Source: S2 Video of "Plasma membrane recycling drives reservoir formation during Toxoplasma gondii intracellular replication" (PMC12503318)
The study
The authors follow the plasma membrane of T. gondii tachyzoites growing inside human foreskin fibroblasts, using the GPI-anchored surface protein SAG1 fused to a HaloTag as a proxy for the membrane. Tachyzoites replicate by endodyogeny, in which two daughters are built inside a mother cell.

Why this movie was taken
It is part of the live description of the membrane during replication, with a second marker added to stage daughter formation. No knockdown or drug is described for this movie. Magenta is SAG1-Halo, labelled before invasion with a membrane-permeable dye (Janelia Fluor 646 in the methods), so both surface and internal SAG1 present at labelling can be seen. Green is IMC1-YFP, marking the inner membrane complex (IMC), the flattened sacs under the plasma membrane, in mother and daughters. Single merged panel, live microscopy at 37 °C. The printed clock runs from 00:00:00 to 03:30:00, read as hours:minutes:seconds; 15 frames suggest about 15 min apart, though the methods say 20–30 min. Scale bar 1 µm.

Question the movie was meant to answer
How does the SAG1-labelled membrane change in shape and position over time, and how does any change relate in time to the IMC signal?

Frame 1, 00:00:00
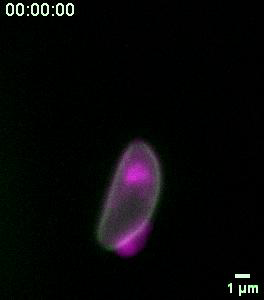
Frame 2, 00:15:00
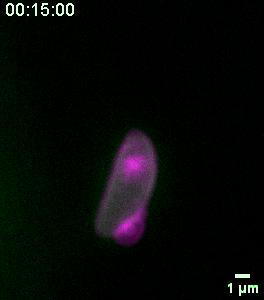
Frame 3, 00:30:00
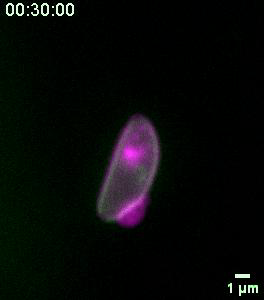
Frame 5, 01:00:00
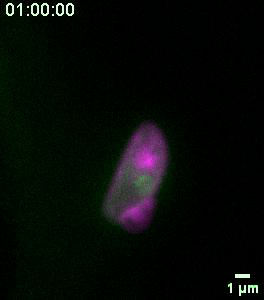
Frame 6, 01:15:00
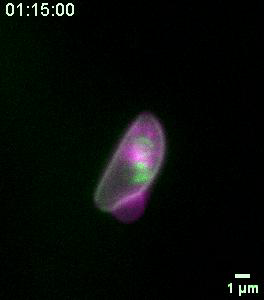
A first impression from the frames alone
A surplus plasma-membrane reservoir exists before budding and is drawn down while daughters are short and still inside the mother. Frames show a SAG1-rich, IMC1-free sac outside the mother's IMC at 00:00, before any daughter IMC1. It dims from about 00:30 and is reduced to a small lobe by 02:15-03:30, while the maternal IMC looks continuous whenever in focus. Established knowledge: daughters take up maternal plasma membrane mainly on emerging. Inference: the mother stores membrane ahead of division and remobilises it before emergence. It remains small at 03:00-03:30, when the mother is long again, which argues against tilt alone.

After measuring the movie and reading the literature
Known membrane pouch shrinks before daughters emerge
In one filmed Toxoplasma parasite, a pouch of extra outer membrane is present before its daughters appear and is mostly gone while they are still short and inside it; the source paper already reports this pouch from the same movie, and the only other movie shows it lasting until the daughters separate.

What counts against the wider claim comes first. Only two movies exist. The lobe shrinks before daughters emerge in 1 of 2, this one. In the other, S1, the loop holds a steady size from 2:20 to 3:20 and goes only as the daughters separate, at 3:30-3:40. Early draw-down is therefore a description of one cell. No z-stack is available to exclude a roll of the cell, and no test here shows where the membrane goes or what it is for.

What is seen in that cell is clear. A SAG1-rich lobe lies outside the mother's IMC in frame 1, before any daughter IMC1. Across 27 analysis settings its median protrusion is 0.90-0.97 um in sharp frames up to 1:30 and 0.27-0.43 um from 2:15 to 3:30; the opposite flank gives 0.17-0.33 um. The late remnant is visible by eye but not separable from that control. The lobe also dims, by about 25% in raw signal and 40% relative to the cell, between 0:00 and 1:30. Whether its area falls before 1:30 depends on the method, and its share of total SAG1 barely changes until 1:15. The size loss spans two blurred frames, while the mother looks shorter and wider. The lobe is still small once length recovers, which argues against simple tilt. Total SAG1 does not fall, so whole-cell bleaching is not the cause.

The structure is the paper's plasma membrane reservoir. The authors show this very cell in Fig 7C and cite this movie for the reservoir appearing before daughter IMC and disappearing when budding starts. They support it with 93% of 163 live parasites and with wild-type TEM and expansion microscopy. A reviewer and the authors discuss the movie as membrane supply for budding, but the authors list several functions as hypotheses. They also show reservoirs that change size and position, one beside emerging daughters, and daughters with none, so fluctuation explains this timing at least as well. Dilution by new unlabelled SAG1 could explain the dimming.

The paper words the timing unevenly, from enlarging while daughters form to reabsorbed after hatching. This cell does not enlarge its reservoir. Two Fig 7C time labels differ from the movie clock by about 15 min, by eye. Earlier papers opened cover excess membrane after K13 loss and membrane gain on emergence.

Verdict: observation confirmed in one cell, already in the source paper; purpose untested.

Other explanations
1. Tilt or roll hides the lobe, about 0.25. For: loss coincides with shorter, wider projection and blurred frames 8-9. Against: still small in sharp frames 13 and 15 after length recovers. A roll about the long axis is not excluded.
2. The reservoir fluctuates or moves independently of budding, about 0.5 as the cause of this timing. For: S8C shows PMRs changing size and position over 10 h, S8E daughters without PMR, and the S1 loop lasts to emergence. Against: nothing in one cell.
3. Dilution by unlabelled new SAG1 explains the early dimming, about 0.4. For: new SAG1 enters the PMR and labelled maternal SAG1 falls across stages while new SAG1 rises (Fig 2F). Against: does not explain loss of protrusion.
4. Bleaching or display scaling as the cause of size loss, below 0.05. Against: total signal stable, result holds across red thresholds.
5. Detached vesicle, below 0.03. Against: stays on one face with a bright shared line; TEM shows a fold over the plasma membrane.
6. Label moved to the internal SAG1 spot: excess fraction 0.123 to 0.163 but varies with focus; undecided.

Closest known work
Nearest: PMC12503318 (opened; the source). Same cell, same claim that the reservoir precedes daughter IMC and goes around budding. Left as new: only a measured size drop in 1 cell while daughters are still short, and no enlargement in this cell; S1 does not repeat the timing.
PMC10105704 (opened, passages): K13 depletion leaves extra SAG1 membrane on or between parasites; a knockdown, with no reservoir timed before budding.
PMC4134349 (opened, passages): daughters gain plasma membrane on emergence, about 180-210 min after initiation; no reservoir in the passages read.
PMC11377541 (not opened, abstract opening): says how daughters acquire plasma membrane was unknown.

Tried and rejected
Mask subtraction failed in soft frames and where daughters raised the green threshold. Radial rays caught daughter edges or lost the rim in frames 8-14. A single-setting perpendicular profile used hand-set angle and rim levels and had no control; repeated over 27 settings with the opposite flank as control. S1 patch measure is usable from 2:20, since neighbouring cells and internal vesicles contaminate earlier frames. Whether lost signal reappears elsewhere could not be tested. No repeated frames: highest frame correlation 0.955.

